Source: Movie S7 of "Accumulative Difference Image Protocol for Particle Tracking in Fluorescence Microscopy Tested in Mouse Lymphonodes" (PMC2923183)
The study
The authors write software that finds small fluorescent objects in noisy image series and draws their paths on one 2D image. They test it on lipid nanoparticles in cultured cells and on lymphocytes in lymph nodes removed from mice.

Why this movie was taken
It is one of the lymphocyte test cases. Labelled natural killer or T cells (which is not stated for this movie) were injected into BALB/c mice about 24 h earlier; the mice's dendritic cells express GFP. The excised node was kept at 37 °C in oxygenated solution and imaged by two-photon microscopy, 50-200 µm deep. Each frame is a 2D projection of a volume (10 planes, 5 µm apart). Grey levels are inverted, so fluorescence is dark. The green line is the software's track for one target, drawn over the images; dark to light green codes time from early to late. There are 264 frames, with no printed clock or scale bar; volumes generally took 16-35 s and sessions 60-90 min. The related figure gives a field of 230 × 230 µm.

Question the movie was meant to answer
How does the tracked lymphocyte move, and does the computed track match it?

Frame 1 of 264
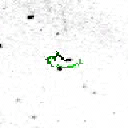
The system is a living lymph node, where transferred lymphocytes crawl through a crowded meshwork of stromal fibres and dendritic cells. In other two-photon studies, T cells in nodes move at about 10 µm/min by actin-driven amoeboid crawling, turning often as they search dendritic cell surfaces [PMC4865483]. Resting NK cells transferred into mice and imaged in removed nodes are also described as highly motile [PMC5009809], so speed alone will not tell the two apart. Which type is labelled here is unknown. The experiment asks how one such cell travels, and whether software can follow it through noise.

About a day after transfer, a few labelled cells lie well apart in this node, as a handful of compact, strongly fluorescent bodies and several fainter ones. The faint ones may be deeper, dimly labelled or cell fragments. The diffuse grain along one side could be dendritic cell GFP, autofluorescence or noise; no dendritic shape can be resolved.

No movement can be seen yet, but the overlay already gives the software's whole prediction: an outward run, a tangle of short steps, then a return on a nearly parallel path, spanning roughly 65 µm if the field is 230 µm wide. The tangle predicts a pause or local search. A bright cell touches the late part of the path, but the track's dark, early end lies elsewhere, so the target's identity needs checking against later frames.

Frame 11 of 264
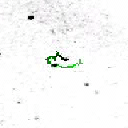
The labelled lymphocytes are crawling independently, each at its own pace. The brightest upper cell stays put, which argues against tissue drift and suggests it is arrested, bound to a neighbour or dead. Meanwhile, the cell at the edge slides about 13 µm along the border and is leaving the field.

The likely target is at the track's early end, which answers the identity question left open earlier: a fluorescent body just at the tip of the dark line advances along it by roughly 8 µm toward the tangle, mostly in the second half of the interval, matching the predicted outward run. The bright cell beside the late path is therefore a neighbour. It travels about 11 µm, veering onto the line and ending elongated there, as a polarised crawling cell might be, though projection blurs its shape.

If volumes took 16-35 s, net speeds are about 1.5-3 µm/min for the target and up to about 5 for the fastest cell. Actin-driven crawling, steered by stromal and dendritic contacts not resolved here, probably underlies these differences. The neighbour's approach to the path could confuse the tracking later.

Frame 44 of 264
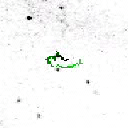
The target lymphocyte continues its outward run, slowly and unevenly. It lingers near the track's early end, then advances in two short spells about 13 µm in all toward the junction before the tangle, mostly in the second half of the interval, with its body staying on or beside the dark line. If volumes took 16-35 s, that is roughly 0.7-1.5 µm/min, well below typical T-cell speeds. Stop-and-go motion could reflect brief adhesions or squeezing through tight gaps, but slow speed alone cannot identify an NK cell.

The neighbour slips off the late path and ends just outside it, after fading and recovering, probably through a depth change. This leaves the two cells separate and eases the earlier concern about confusion. Another cell wanders about 8 µm outward and then partly back, so its net displacement understates its activity. The brightest cell rounds up yet barely moves, consistent with arrest or death. A labelled cell also appears near the upper edge, while the earlier border cell is gone: lymphocytes are exchanging through the imaged volume.

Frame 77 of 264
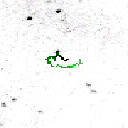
The target lymphocyte has interrupted its outward run for a small side trip. It first passes the track's junction by about 6 µm toward the tangle and stays there for ten or so frames, then fades almost completely for about a dozen, through a depth change or cover by the overlay. It re-emerges strongly at the tip of the short spur off the main path, roughly 9 µm from where it began. The spur therefore seems to record real cell movement rather than tracking noise, although the cell's identity across the faint spell is inferred from place and timing. The cell may be probing a gap or a contact, but neither is resolved.

The cell beside the late path fades away within about ten frames while others stay bright, so it probably left the imaged depth rather than bleached. Farther out, two cells converge, come within roughly a cell diameter, then separate. Their step-by-step positions suggest that they swapped places, so the endpoints hide most of their movement; whether they touched is uncertain in projection. The upper-edge cell moves inward and strengthens, probably entering the imaged depth more fully, then slows. Another lymphocyte enters at one side, while the brightest remains stationary.

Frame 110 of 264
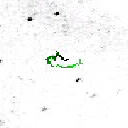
The target lymphocyte abandons its side trip and resumes its route toward the tangle. It hovers around the spur at first, backs out to the junction while dim, then reaches the tangle's near side and holds in its inner corner for several frames, a shift of roughly 16 µm, before weakening again at the end. That order matches the track. With volumes every 16-35 s, net speed is about 1-2 µm/min. The reversal probably reflects lost adhesion or a blocked gap followed by repolarisation of the actin-driven front, but neither is resolved.

Its neighbours show that faster crawling is possible in this tissue. Of the pair that had crossed, one moves about 20 µm toward the tracked region, fastest early on, and ends bright and two-lobed, perhaps deforming as it squeezes through. Its former partner drifts away and fades, probably changing depth. The upper-edge cell creeps inward by about 5 µm while the brightest barely shifts, so these differing paths argue for individual migration over tissue drift.

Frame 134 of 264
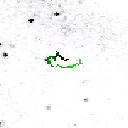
The target lymphocyte skirts the tangle and reaches the far turning point of its route. It reappears early along the near, upper edge of the tangle, holds there for about ten frames, then creeps round the outer shoulder and ends at the outermost tip, where its signal is stronger. That is a shift of about 15 µm, or 1-2.5 µm/min if volumes took 16-35 s, much as before. Because the cell runs beside the overlay for most of this stretch, its route to the tip is supported. For a few frames the tip and the adjoining interior darken together, as a stretched cell might look, so finer loops inside the tangle cannot be judged.

At the nearby border, two labelled cells pass about 20 µm apart in opposite directions. One enters and crawls steadily inward by about 15 µm; the other emerges faintly, brightens while moving outward, and is leaving. Opposite paths this close are hard to explain by tissue drift or one shared attractant gradient; each cell probably follows its own polarity and local contacts. The two-lobed cell fades with little lateral movement, probably changing depth, which leaves its suspected squeezing unconfirmed.

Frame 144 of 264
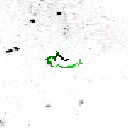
Two lymphocytes near the border now crawl toward each other, and one clearly switches from pausing to migrating. The cell that had entered earlier stays compact and nearly still for the first half, then stretches along its direction of travel and advances about 10 µm. If volumes took 16-35 s, that burst is roughly 4-8 µm/min. This order fits polarisation with actin-driven protrusion before the rear catches up, although the label shows neither actin nor individual protrusions. Its partner brightens, probably entering the imaged depth, and moves about 8 µm inward. They end almost end to end; true contact cannot be judged in projection, and their meeting may be chance or a shared tissue route.

The target turns back from the outer tip. It leaves within a few frames, shows briefly inside the tangle, then sits dim at the tangle's lower end, roughly 10 µm from the tip. The retreat agrees with the track, but the weak signal makes its position approximate and suggests that part of the change is in depth. The two bright upper cells share a 3-4 µm shift, perhaps slight local drift, but a lower cell moves about 9 µm the opposite way.

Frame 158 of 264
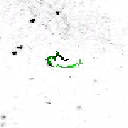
The border lymphocytes meet and then part, so their encounter is brief and ends without a stable pair. They close up, merge into one signal for a few frames, then lie across their approach line before separating to about 15 µm. The merged phase lasts roughly 1-3 minutes at 16-35 s per volume. One cell then lies about 10 µm farther inward, while the other ends about 6 µm from the meeting place. They may have slid past each other or one may have reversed; their identities are lost during the overlap. Short adhesion or simple crowding could explain this, and projection could hide a gap in depth.

The target makes one more local excursion before the return leg. From the tangle's lower end it moves back out about 8 µm to the outer margin, sharpens and pauses there, fades, then shows again at the lower corner about 8 µm away, where the return path starts. Returning to nearly the same place fits local searching or repeated repolarisation around the tangle rather than a single straight passage. Two lower cells move in opposite directions, again arguing against drift.

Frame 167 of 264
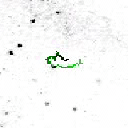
The target lymphocyte has left the tangle and is crawling along the return path. Its body advances about 9 µm in small steps from the lower corner, dimming and recovering on the way but staying on or just beside the line. That is about 1.7-3.5 µm/min if volumes took 16-35 s. Because the cell stays visible beside the thin line, this is a better test of the track than the tangle was, and the two agree. Short steps on one heading fit a maintained front-rear polarity, perhaps along a stromal path not resolved here.

The two border cells keep separating, to about 20 µm, but swap roles. The inner one pauses and changes from ragged to compact, while the outer one stretches early, then shortens as it ends about 6 µm nearer the border, as expected if its rear catches up with its front. Departure in opposite directions would fit sliding past each other, though reversal remains possible. The upper cells barely move, so tissue drift cannot explain these paths.

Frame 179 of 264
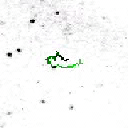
The target lymphocyte has stalled at the start of its return leg. Its signal stays at the bend below the tangle throughout the interval, about as strong at the end as at the start, with no resolvable advance along the thin line. An even signal makes a large depth change unlikely, so it has probably lost traction or is holding a local contact.

The border cells no longer separate. The outer one stretches toward the border, then rounds up after only about 4 µm. The inner one leaves its pause and turns: it lengthens across its earlier axis, along its new heading, then becomes compact after about 8 µm (1-2.5 µm/min at 16-35 s per volume). That order fits a repolarised front followed by rear retraction. The gap narrows slightly to about 18 µm, but this alone does not show attraction.

Two lower cells move 6-8 µm on similar headings, one steadily and the other mostly early, while a third goes the opposite way and the upper pair barely shifts. Each cell's own stop-and-go crawling explains this better than tissue drift.

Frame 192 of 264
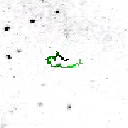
The target lymphocyte ends its stall and resumes the return leg. Its body leaves the bend below the tangle, pauses, then appears under the next thickening of the line about 8 µm on, at roughly 1-2 µm/min if volumes took 16-35 s. The direction agrees with the track, but the overlay blurs the last position. Resuming on the same heading suggests that a local contact held it without erasing its polarity, though neither is resolved.

Another labelled lymphocyte enters above the border pair, faint at first. It crawls steadily inward by about 14 µm (2-4 µm/min) as it brightens, probably entering the imaged depth. Below it, the outer border cell stays stretched and irregular yet gains only about 5 µm, so a drawn-out shape need not mean fast travel. The inner one holds its place, then fades quickly while others stay bright, which fits movement in depth better than bleaching. The brightest upper cell still does not move.

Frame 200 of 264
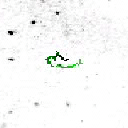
The lymphocyte that recently entered above the border pair keeps crawling inward, with a sign of front-rear cycling. It barely moves at first, stretches along its heading, then shortens after gaining about 10 µm (2-5 µm/min at 16-35 s per volume). That order fits actin-driven protrusion followed by rear retraction, though the label shows neither directly.

The border pair dims. The inner cell fades out in the first half, probably leaving the imaged depth. The outer one shifts about 6 µm inward, then flattens into a thin, dim streak late on; a partial depth change or true elongation could both give this. The upper pair stays bright, shifting only 2-3 µm, while two lower cells move 5-6 µm on other headings, so a whole-tissue shift is unlikely.

The target lymphocyte pauses at the first thickening of the return path. It darkens the same place through the interval with no clear advance, which confirms that it resumed its route in the previous interval and then stopped again.

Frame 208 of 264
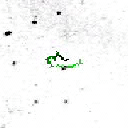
The target lymphocyte makes a short burst along the return leg, then stalls again, so it keeps its stop-and-go habit. Its signal leaves the first thickening and appears just below the thin line by the next frame, roughly 7-9 µm on, then advances only 1-2 µm. The overlay blurs its starting point, so the burst speed is uncertain, but its later visible position beside the line supports the track.

The outer border cell stays in the imaged depth. Its thin streak thickens and brightens as it moves inward along the streak's axis, then turns roughly at right angles and lengthens along the new heading, covering 8-9 µm net (about 2-4 µm/min). This suggests a new actin-driven front, though actin is unlabelled.

The recent entrant above pauses, stretches back toward the border and retreats about 5 µm, probably by repolarising. Two lower cells shift about 4-6 µm toward the tracked region while the upper pair moves only 2-3 µm, so uniform drift cannot explain these paths.

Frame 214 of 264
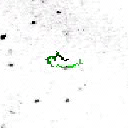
The recent entrant above the border pair has committed to the reversal begun in the last interval. It barely moves at first, then heads steadily toward the border and reaches it, about 10 µm back (roughly 3-6 µm/min at 16-35 s per volume). A narrow projection remains on its inward side while the bulk of the cell leads, which fits a trailing rear (uropod) behind a repolarised front, though part of the body may already be outside the field.

The outer border cell has not kept its new heading: it shortens along that axis, then lengthens toward the border and becomes compact after about 7 µm. A faint signal appears between these two cells and persists, probably another lymphocyte entering the imaged depth.

The target lymphocyte stays nearly stalled, advancing about 3-4 µm beside the return path while its signal drops to roughly half by the end, perhaps as it starts to change depth. The upper pair and lower cells shift only 1-4 µm, so shared drift cannot explain the two border-directed turns. Independent repolarisation is likely, but a local cue is possible.

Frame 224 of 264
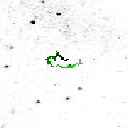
The target lymphocyte ends its stall and moves about 10 µm along the return leg. Its signal weakens beside and on the line, is lost for about four frames although the overlay is thin there, then reappears as a compact spot inside the next thickening (about 1.7-3.7 µm/min at 16-35 s per volume). It therefore probably dipped out of the imaged depth while advancing, so part of its path is lost in projection. The place of its return fits the track's order, and the unchanged heading suggests the pause did not erase its polarity.

The recent entrant completes its reversal and crosses the border steadily. It stays bright until only a sliver remains, so it left sideways, not in depth. The outer border cell also gains about 8 µm toward the border, dimming midway and ending thin and bright. The faint signal between them is now more convincingly a lymphocyte: it persists and creeps about 7 µm the other way from the entrant's earlier heading, which weakens the idea of one shared local cue.

The brightest upper cell keeps its place but shows a small, flickering extension; if real, this favours a living, anchored cell over a dead one.

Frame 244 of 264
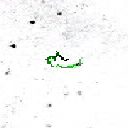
The target lymphocyte keeps its heading and crawls to the last branch of the return path, about 13 µm on (roughly 1-2.5 µm/min at 16-35 s per volume). Most of that gain comes before it settles, as a dark body at the base of the final spur, in the last third of the interval. The overlay hides it briefly midway, but both endpoints support the track's order.

The faint signal near the border is now clearly a lymphocyte: it brightens strongly, probably by entering the imaged depth. It first edges about 6 µm toward the border, pauses, then turns inward by about 10 µm and ends as a wedge with its narrow end trailing. That suggests a repolarised front with a tapering rear. The outer border cell dims and turns to run about 12 µm along the border.

A lower cell is faster, travelling about 21 µm while mostly stretched along its heading, then becoming compact as it slows. Two others move in opposite directions, and the upper pair stays put, so individual motility again fits better than drift.

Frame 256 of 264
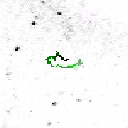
The target lymphocyte enters the final spur of its track. It stays dark at the spur's base at first, then appears about 7-9 µm along it around mid-interval and weakens into the overlay (about 1-3 µm/min at 16-35 s per volume). The direction fits the track, but the cell's last position cannot be separated from the line.

The bright lymphocyte near the border drops its inward heading. Its wedge shape rounds up, it creeps about 6 µm parallel to the border, then turns inward again by about 4 µm and ends with a small extension on its inner side. Rounding before each new heading suggests that it retracts the old front and rear before repolarising. The outer border cell fades, probably changing depth.

The brightest upper cell narrows and stays so for several frames while shifting only 2-3 µm; this modestly supports a living, anchored cell, though a depth change could look similar. Two lower cells move about 8 and 13 µm on different headings, as expected of independent crawling.

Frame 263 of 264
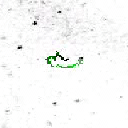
The target lymphocyte reaches the end of its final spur, completing the route the overlay predicted. Its signal is weak within the overlay at first, then a dark body appears about 7 µm farther on, at the tip, in the second half of the interval and stays there (roughly 2-4 µm/min at 16-35 s per volume). The visible positions therefore support the track's order and endpoint, but not every step inside the tangle. The route is well over 100 µm long yet ends only about 20 µm from its start: slow, stop-and-go crawling that retraces nearby tissue. This fits local search, though it identifies neither the cell type nor a guiding cue.

The bright lymphocyte near the border advances about 6 µm toward the side of its earlier small extension. It stretches, rounds briefly, then stretches again, as expected from repeated actin-driven protrusion and rear retraction, although only a few pixels define its shape. The upper pair shifts just 2-3 µm and the lower cells pause, so these advances are not shared drift.

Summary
In this lymph node, transferred lymphocytes crawl independently, each alternating between pauses and advances. Actin-driven protrusion and rear retraction probably drive this, with grip from stromal and dendritic contacts, although none of these is resolved. The 60-90 min session length favours about 16-20 s per volume, so the times below are approximate. The target runs slowly outward, makes a short side trip (frames 44-77, 12-26 min) and backs out into the near side of the tangle by about frame 105 (28-35 min). It skirts the tangle's edge to its far tip at frame 134 (36-45 min), retreats to the tangle's lower end, moves out to the margin again and comes back. It begins its return by frame 158, stalls around frames 168-180 (45-60 min), again around 193-200 and 203-213, then reaches the final spur's tip by frame 263 (70-88 min). Meanwhile, other labelled cells enter, leave and reverse near the border, and two meet briefly between frames 144 and 158. Their opposed paths show individual motility, although a small tissue shift cannot be excluded.

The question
The movie largely answers it. The target moves by slow stop-and-go crawling: a route of roughly 150-200 µm averages about 2-3 µm/min, yet ends only about 21 µm from its start. That fits local search, but does not identify the cell type or a cue. The computed track matches the visible cell in order and endpoint: the early end (frames 1-11), the spur (77), the tangle's near side and upper edge (100-120), the outer tip (134), the return (167, 179, 200, 214) and the final spur (263). The match remains unproven for fine loops inside the tangle and for the faint spells. The cell is nearly lost around frames 59-72, beside or under the overlay, and again at 220-223, where the line is too thin to hide it and a dip in depth is likely. Movement in depth is lost in projection, so true path length and speed may be higher.

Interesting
1. The target resumes the same heading after return-leg stalls (frames 179-192, 200-201 and 214-224), but backs out of its side trip (77-105) and shuttles between the tangle's lower end and margin (134-158). Polarity may survive some pauses, or a stromal path may restore the direction. Confidence is moderate for the behaviour, low for the cause. Imaging labelled actin and stroma in 3D without the overlay would test this.

2. Two border lymphocytes merge for a few frames, then part (144-158). This could be brief adhesion, crowding or a miss in depth. Confidence in a close approach is high, in contact low. Two-colour labelling, finer planes and adhesion blockade would distinguish these.

3. The brightest upper cell, which I called stationary, creeps about 13 µm over the movie, while the upper-edge cell shifts only about 5 µm from frame 110. It may be a living, weakly mobile cell, or one carried by local tissue deformation. Confidence in the displacement is fairly high, in viability low. A viability dye and registration to stromal landmarks would test this.

